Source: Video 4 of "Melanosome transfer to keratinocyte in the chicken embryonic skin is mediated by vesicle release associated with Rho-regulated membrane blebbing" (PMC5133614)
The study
The authors label melanocytes in living chicken embryos and film them in pieces of skin that keep their three-dimensional structure, to learn how pigment-containing melanosomes pass from melanocytes to keratinocytes.

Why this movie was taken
It is part of the basic description of melanocyte behaviour at successive embryonic stages, here embryonic day 9 (E9), with no inhibitor. Neural crest cells of pigmented Hypeco nera embryos were electroporated at E2 with gapEGFP, a membrane-tethered EGFP, so green shows the melanocyte plasma membrane. Neighbouring keratinocytes are unlabelled. The skin was embedded in agarose-containing medium and filmed by confocal microscopy. Single panel showing a melanocyte dendrite; frames 30 s apart, 630 s in total. No scale bar or clock is visible in the frames supplied.

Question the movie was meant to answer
How do the shape and surface of a melanocyte dendrite behave over time at this stage?

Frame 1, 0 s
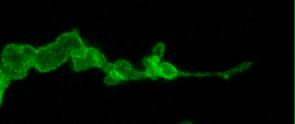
A melanocyte makes pigment in melanosomes and extends dendrites among keratinocytes, which take the pigment up. How it crosses is debated: proposals from other work include release and uptake of naked melanosomes, keratinocytes engulfing dendrite tips, fusion of the two membranes, and shedding of membrane-wrapped packets. The dendrite's shape depends on a plasma membrane anchored to cortical actin, with myosin tension able to squeeze the cytoplasm and microtubules supporting the shaft and carrying melanosomes. Here gapEGFP reports only the melanocyte's membrane; melanosomes and the surrounding keratinocytes are unseen. Filming untreated E9 skin asks whether the dendrite surface is stable or continually remodelled.

At the start, this dendrite is far from a smooth cable. Its thicker part is a chain of rounded swellings separated by constrictions, several with a membrane rim around a dimmer interior, as expected of cytoplasm-filled lobes. Smaller lobes cluster farther out, one projecting sideways, and beyond them the dendrite thins abruptly to a fine process ending in a slightly wider, angled tip. Brighter patches among the lobes are probably overlapping or folded membrane. The rounded shapes suggest blebs, where pressure pushes out weakly anchored membrane, but stable varicosities or moulding by keratinocytes could look alike; only their behaviour over the coming minutes can separate these.

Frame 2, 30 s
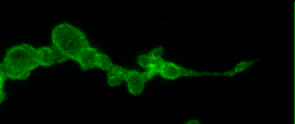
The dendrite is actively remodelling its surface: within 30 s it has redistributed its swellings while staying continuous. In the thick part, one elongated swelling has collapsed to a small lobe and a narrow neck, while its outer neighbour has ballooned sideways into a large, smooth oval. That pairing suggests cytoplasm squeezed from one compartment into the next, probably by actomyosin contraction, inflating membrane where the cortex is weak or detached. Farther out, a rounded lobe now bulges from the opposite side of the shaft, and in the distal cluster the sideways lobe has shortened while one beside it has rounded out.

This speed argues against stable varicosities and favours blebbing, although squeezing by unseen keratinocytes or movement through the optical plane could contribute. The lobe at the base of the fine process and the process itself largely persist, though the base has broadened and the tip is now more spindle-shaped. No lobe has clearly detached, so this shows reshaping, not shedding.

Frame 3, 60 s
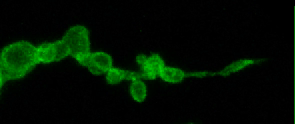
The dendrite keeps shifting cytoplasm between its compartments, and the traffic now looks reversible. The large oval inflated a moment ago has shrunk to a narrower, upright lobe, while the collapsed neck on its cell-body side has refilled into a broad segment and a lobe on its outer side has rounded up around a dim interior. In other cells a rebuilt, contractile actin cortex draws blebs back over 1–2 min (PMC4632591), so shrinkage within 30 s is quick for that alone. Rapid outflow into the refilling neighbours probably contributes, although actin is unlabelled and a shift in the optical plane could exaggerate the change.

Farther out, the side bulge has become a distinct oval on a narrow neck as the shaft beside it thinned. Such a neck could precede pinching off, but the lobe still touches the dendrite, and blebs can equally be drawn back in. The fine process persists, while its tip swelling has lengthened and thickened, perhaps as membrane and cytoplasm move outward, so remodelling extends to the dendrite's end.

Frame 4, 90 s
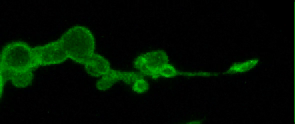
The dendrite pulls one side bleb back while inflating others, which favours retraction over pinching off for the narrow-necked lobe: it has shrunk to a small, round lobe still against the shaft, and the shaft beside it has thickened as if taking its contents back. Its rim carries more gapEGFP signal, probably because membrane crowds or folds as the enclosed volume falls, consistent with a contracting actin cortex.

Elsewhere pressure finds new outlets. The upright lobe nearer the cell body has re-expanded into a smooth sphere, a new bulge has appeared beside the large swelling closest to the cell body, and the compact distal cluster has opened into a broad, dim-centred lobe as its neighbour at the base of the fine process shrank. Local exchange of cytoplasm could explain that pairing, though volumes cannot be read from a flat image.

The tip swelling has shortened and brightened, and its link to the fine process is barely visible; the link may be very thin or out of focus, so separation is not established.

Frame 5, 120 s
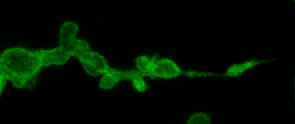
The dendrite is reusing the same sites for blebbing. The sphere that had re-expanded has collapsed again, leaving a narrow, finger-like lobe with a smaller bulge at its outer foot, so this region has now inflated and shrunk twice in two minutes. A weak patch of cortex that repeatedly detaches and is then rebuilt and contracted would explain this, though 30 s sampling cannot give the true rhythm. The swelling nearest the cell body has widened meanwhile, but the bulge beneath it has shrunk and this stretch as a whole gained no outline area, so it may have refilled from its own bulge rather than from the collapsing sphere.

The distal pair has also swapped: the broad lobe has shrunk to a small round one, while its neighbour at the base of the fine process has ballooned, strengthening the case for local exchange. The narrow-necked side bleb is still attached, now as a short finger.

A faint thread again joins the tip swelling to the fine process, so the earlier gap was probably a thin or out-of-focus link. Beyond the swelling, a hair-thin extension has appeared, possibly a filopodium-like protrusion or a retraction fibre.

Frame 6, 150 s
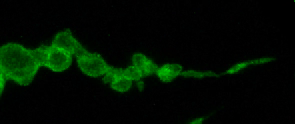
The dendrite is now inflating its formerly slender middle shaft while emptying lobes on either side, so blebbing is not confined to a few fixed sites. Several small compartments and a larger underside lobe crowd the shaft, and the swelling at the base of the fine process has shrunk and brightened, consistent with membrane gathering as volume falls. Nearer the cell body, the finger-like lobe has shortened and dimmed while a sharply rimmed sphere has rounded up beside it, perhaps a new outlet for the same pressure.

The side bleb last seen as a short finger is now a small, dim remnant with a dark gap between it and the shaft. This could be a shed fragment, but retraction with the neck out of focus is equally plausible.

The tip swelling has become slender as the hair-thin extension beyond it thickened without clearly lengthening, suggesting that membrane and cytoplasm spread into an existing protrusion rather than retracting along a fibre.

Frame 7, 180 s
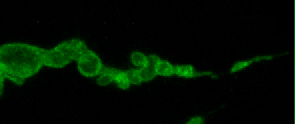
The dendrite is pushing swelling outward into its fine process. The single lobe at the process base has given way to two compartments in line, a rounded one and a brighter, blunt-ended one occupying what was thin process 30 s ago. This fits cytoplasm squeezed outward and partitioned by a new constriction, while the remaining process has become thinner and dimmer.

Behind it, one lobe has rounded into a narrow-based bleb beside a broad, dim-centred shaft segment. Nearer the cell body, the sphere and finger-like lobe have merged into one broad segment, while their outer neighbour has contracted from an oval into a smaller sphere, so constrictions move and dissolve as well as form.

The dim side remnant is gone, with no free fragment nearby. It had shrunk at every step since its peak at 60 s, about the 1–2 min in which other cells draw a bleb back by its cortex (PMC4632591), so resorption is likely, though loss from the optical plane is possible.

The tip has again sent out a hair-thin extension, now beyond its earlier reach, suggesting renewed protrusion. Its link to the process is again unresolved.

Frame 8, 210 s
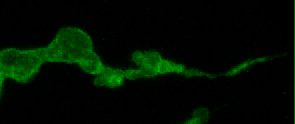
The dendrite is concentrating swelling in one large bleb while emptying compartments on both sides of it. The broad segment formed by the merged lobes has ballooned into a smooth dome, while the sphere just beyond it has collapsed to a small, angular lobe and the swelling nearest the cell body has narrowed. Cytoplasm squeezed in from both sides would explain this, with the dome's cortex yielding on one side only. The whole dendrite's outline area hardly changes as the dome fills, which supports redistribution, though a flat image cannot show that the volumes balance.

Farther out, the dendrite has partly deflated, losing roughly a tenth of its outline area: the middle shaft has thinned, the narrow-based bleb has shrunk against its neighbour, and the two compartments in the process base have flattened into a taper. That outward swelling was therefore transient, not lasting growth.

The tip swelling has spread into a slender strand that nearly meets the fine process, favouring continuity over separation. A nearby labelled process has also grown a rounded end lobe, so this behaviour is not unique to one dendrite.

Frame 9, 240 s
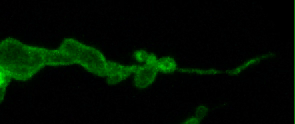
The dendrite empties its largest bleb back into the shaft and inflates new ones at both ends, so even a bleb this large is reversible within 30 s. The dome has sunk to a low, angular shoulder, while the collapsed lobe just beyond it has refilled into a broad segment and the swelling nearest the cell body has widened. The two neighbours that emptied as the dome grew have thus refilled as it shrank, which supports cytoplasm moving along the shaft. The blunt outline could mean a rebuilt actin cortex pulling the membrane in, but a collapse this fast suggests outflow into the refilling neighbours as well, and actin is unseen.

The distal dendrite has partly refilled, mainly by regrouping into new lobes: an oval bleb hangs beneath the shaft, a small sphere sits on the opposite side, and the tapered process base has rounded into a rimmed sphere. Beyond it, the fine process is a taut, slender thread reaching almost to the tip strand, further favouring continuity. The tip's reach has shortened, probably by retraction, although tilting out of focus is possible.

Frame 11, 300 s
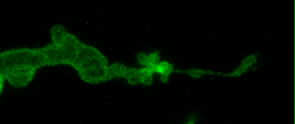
The dendrite has again moved its blebbing to new outlets, in two steps. The angular shoulder first reinflated into a large oval, then within 30 s reshaped into a wider shaft segment carrying one finger-like bleb on top, while the segment beyond it rounded into a broad swelling. Both stretches gained outline area, so the swelling beyond need not have filled from the oval; cytoplasm may have come from elsewhere, or the lobes may have flattened toward the viewer. Nearer the cell body, curved membrane rims appeared inside the outline of the wide swelling, perhaps a bleb seen face-on or folded membrane; the shaft there is now more tubular, with a round bleb hanging beneath it.

In the distal cluster, the sphere at the process base enlarged outward, then shrank into a bright, compact knot, and the underside oval gave way to several small lobes. The brightness suggests crowded membrane after volume loss.

A small spindle has formed midway along the fine process, possibly trapped cytoplasm or tension-driven beading. A thread now runs almost unbroken to the tip, which has shortened and thickened, favouring retraction over shedding.

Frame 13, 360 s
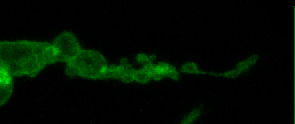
The dendrite moves its swellings again, and blebbing now reaches the fine process. Near the cell body, the round underside bleb sinks back into a shaft that ends up wider, consistent with its contents being reabsorbed. The finger-like bleb has also gone. A sphere balloons beneath the neighbouring segment, then shrinks within 30 s to a small lobe as a sphere rises on the opposite side and the segment beyond widens into an oval. Strong gapEGFP signal marks the constrictions flanking this pair, probably membrane gathered where a contractile cortex narrows the shaft.

The spindle on the fine process has shortened into a one-sided, dim-centred bulge, more like a small bleb than a passive tension bead. It lies closer to the distal cluster, but a dark gap now separates them. One lobe above the cluster also has only a tenuous link. Either could be an early shedding step, but earlier gaps closed again, so thin or out-of-focus necks remain more likely. The tip lengthened, then drew back slightly.

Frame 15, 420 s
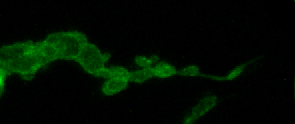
The dendrite passes its swelling outward along the shaft. First, the oval segment rounded into a large, sharply rimmed sphere as the sphere beside it sank to a blunt lobe and the wide shaft toward the cell body split into rounded compartments. Within the next 30 s the large sphere narrowed, leaving a small side lobe, while a new oval bleb ballooned beneath the shaft just beyond its outer neck and the segment on its cell-body side broadened. Cytoplasm was therefore probably squeezed out in both directions, through a neck that constricts but stays open. The compartments have largely merged again, as expected of transient contractile rings rather than fixed partitions.

The bulge on the fine process is rejoined to the distal cluster by a thin thread, and the lobe above the cluster still meets its neighbours, weakening the case for early shedding. The tip has narrowed while a hair-thin extension reaches beyond it, suggesting renewed protrusion. The neighbouring labelled process has widened and advanced with a blunt end, so remodelling continues there too.

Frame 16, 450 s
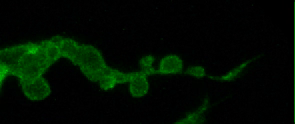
The dendrite relieves pressure sideways along its length, drawing down parts of the shaft while inflating blebs from its flanks. Near the cell body, a small underside lobe balloons into a large, rimmed sphere with a broad base as the arched segment just beyond it narrows into small compartments. That segment loses far less outline area than the bleb gains, and the visible dendrite as a whole grows by about 6%, so much of the bleb's cytoplasm probably came from the cell-body side, beyond the field, or from above or below the imaged plane. The oval that inflated beneath the shaft has shrunk to a compact lobe with slightly stronger gapEGFP signal, as expected when membrane crowds during retraction.

Farther out, two spheres now bulge from opposite sides of a shaft thinned almost to a thread, suggesting that local cortical contraction emptied it into them. The smaller lobe above has a visible stalk to the shaft, further weakening the case for shedding. The bulge on the fine process sits slightly farther out, while the tip has broadened into a strand. The neighbouring process has lost its blunt end and tapers to fine extensions, so its swelling also reverses.

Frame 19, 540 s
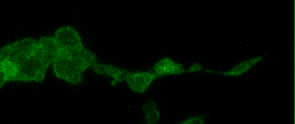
The dendrite takes its side blebs back into the shaft and then opens a new outlet. Near the cell body, the large underside sphere is resorbed within 30 s, while the shaft above it broadens and the segment beyond swells into a long oval, consistent with displaced cytoplasm moving outward. That oval then contracts from its outer end. A faint, blurred bulge appears on its upper flank and rounds into a sharply rimmed sphere, with a second lobe opposite, as expected if contraction drives cytoplasm through locally weak cortex.

Farther out, the stalked lobe shrinks to a finger and merges with the neighbouring swelling, so its neck ended in resorption rather than shedding. The underside sphere also broadens into the shaft. The bulge on the fine process shifts outward, returns and shrinks along a mostly continuous thread, suggesting mobile contents. The tip shortens, then refills and re-extends.

A separate labelled oval below probably belongs to another process, since its origin may lie outside the field.

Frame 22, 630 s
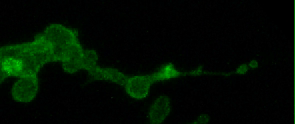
The dendrite ends the movie still blebbing, while its tip appears as beads. The pair of lobes raised on opposite flanks at 540 s first shrinks back, leaving a small spike. Nearer the cell body, the wide segment rounds up behind a narrow neck, then pushes out two spheres of its own. Within 30 s the lower sphere enlarges while the upper sinks to a low bump and a broad dome rises just beyond it, consistent with squeezed cytoplasm leaving sideways and outward. The patch of strong gapEGFP signal inside this segment may be folded or internal membrane.

Farther out, the underside bleb hangs on a stalk, shortens toward the shaft, then reinflates, so its neck again does not lead to release. The distal cluster extends outward, rounds up and contracts to a bright knot.

The tip first trails off into a dim, blurred strand reaching well past its sharp part, then shows two small beads, the outer one barely linked, with only a faint trace beyond. Pearling of a retracting tip could produce this and makes it a shedding candidate, but part of the tip may simply lie out of focus, and the movie ends before its fate is known. Throughout, the surface is continually remodelled by mostly reversible blebs.

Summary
A melanocyte dendrite is a membrane tube holding cytoplasm under pressure. Actomyosin contraction probably squeezes that cytoplasm, and membrane bulges out where the cortex is weak. gapEGFP shows only the membrane, so the cortex is inferred.

The dendrite began as a chain of swellings leading to a fine process (0 s) and never settled. By 30 s one swelling had collapsed as its neighbour ballooned. One region inflated and shrank twice by 120 s. At 180 s swelling spread into the base of the fine process, but by 210 s it had flattened, while a large dome filled nearer the cell body as compartments on both sides emptied. The dome sank and its neighbours refilled by 240 s. From 360 s the fine process carried its own bulge. A large underside bleb filled at 450 s and was resorbed by 480 s. The tip repeatedly extended and shortened, ending as two beads (630 s), perhaps partly out of focus, while large blebs still stood on the shaft. No release was established.

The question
The movie answers this clearly for one dendrite: its surface is unstable and is continually reshaped by rounded, mostly reversible blebs, while the overall path of the dendrite persists. Many large blebs rise or collapse within one 30 s interval, the limit of the sampling; a narrow-necked one shrank steadily over about two minutes. The best evidence is 0–120 s (swellings exchanged and sites reused), 210–240 s (the dome filled and sank) and 450–480 s (the underside sphere was resorbed).

It answers only partly what drives this and where it leads. A flat image every 30 s cannot give volumes or true rhythm, actin is unlabelled, and squeezing by unseen keratinocytes remains possible. Other work points to contraction: RhoA is required for melanocyte blebbing in chicken embryonic skin (PMC10379423). In the companion movie with the Rock inhibitor Y27632, blebs already thin out before the drug label appears, so that movie alone is not a clean test. Without melanosomes or keratinocytes in view, this movie does not show pigment transfer.

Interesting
1. Neighbouring compartments often change in opposite directions (30, 210, 240 s), while the dendrite's total outline area varies by only about 3% (standard deviation), less from step to step than if its parts changed independently. Local contraction may thus pump cytoplasm along a hydraulically connected dendrite. I am moderately confident, since lobes sliding along the shaft would look similar and the total did rise about 6% at 450 s. Fast volumetric imaging with a cytoplasmic dye and an actin or myosin reporter would test it, as would blebbistatin, preferably a photostable form because blue light inactivates the original.

2. Narrow-necked shaft blebs mostly drew back in here at E9. In the companion E12 movie, a bleb on the flank of a dendrite shaft hangs for about two to three minutes and is then released, so a side position does not prevent shedding. Release may instead depend on stage, perhaps on melanosomes entering the bleb. The tip beads at 630 s may be a separate route, or simply pearling. Confidence is low. Longer, faster stacks at both stages, with melanosomes in view and one bleb bleached to test continuity, would decide.

3. A bulge on the fine process shifted outward and back (360–540 s), with a remnant at 630 s. It could be a travelling cytoplasmic packet, perhaps carrying melanosomes, or a bleb re-forming at nearby sites. Confidence is low to moderate. Imaging melanosomes and microtubules together, with nocodazole treatment, would separate transport from local blebbing.

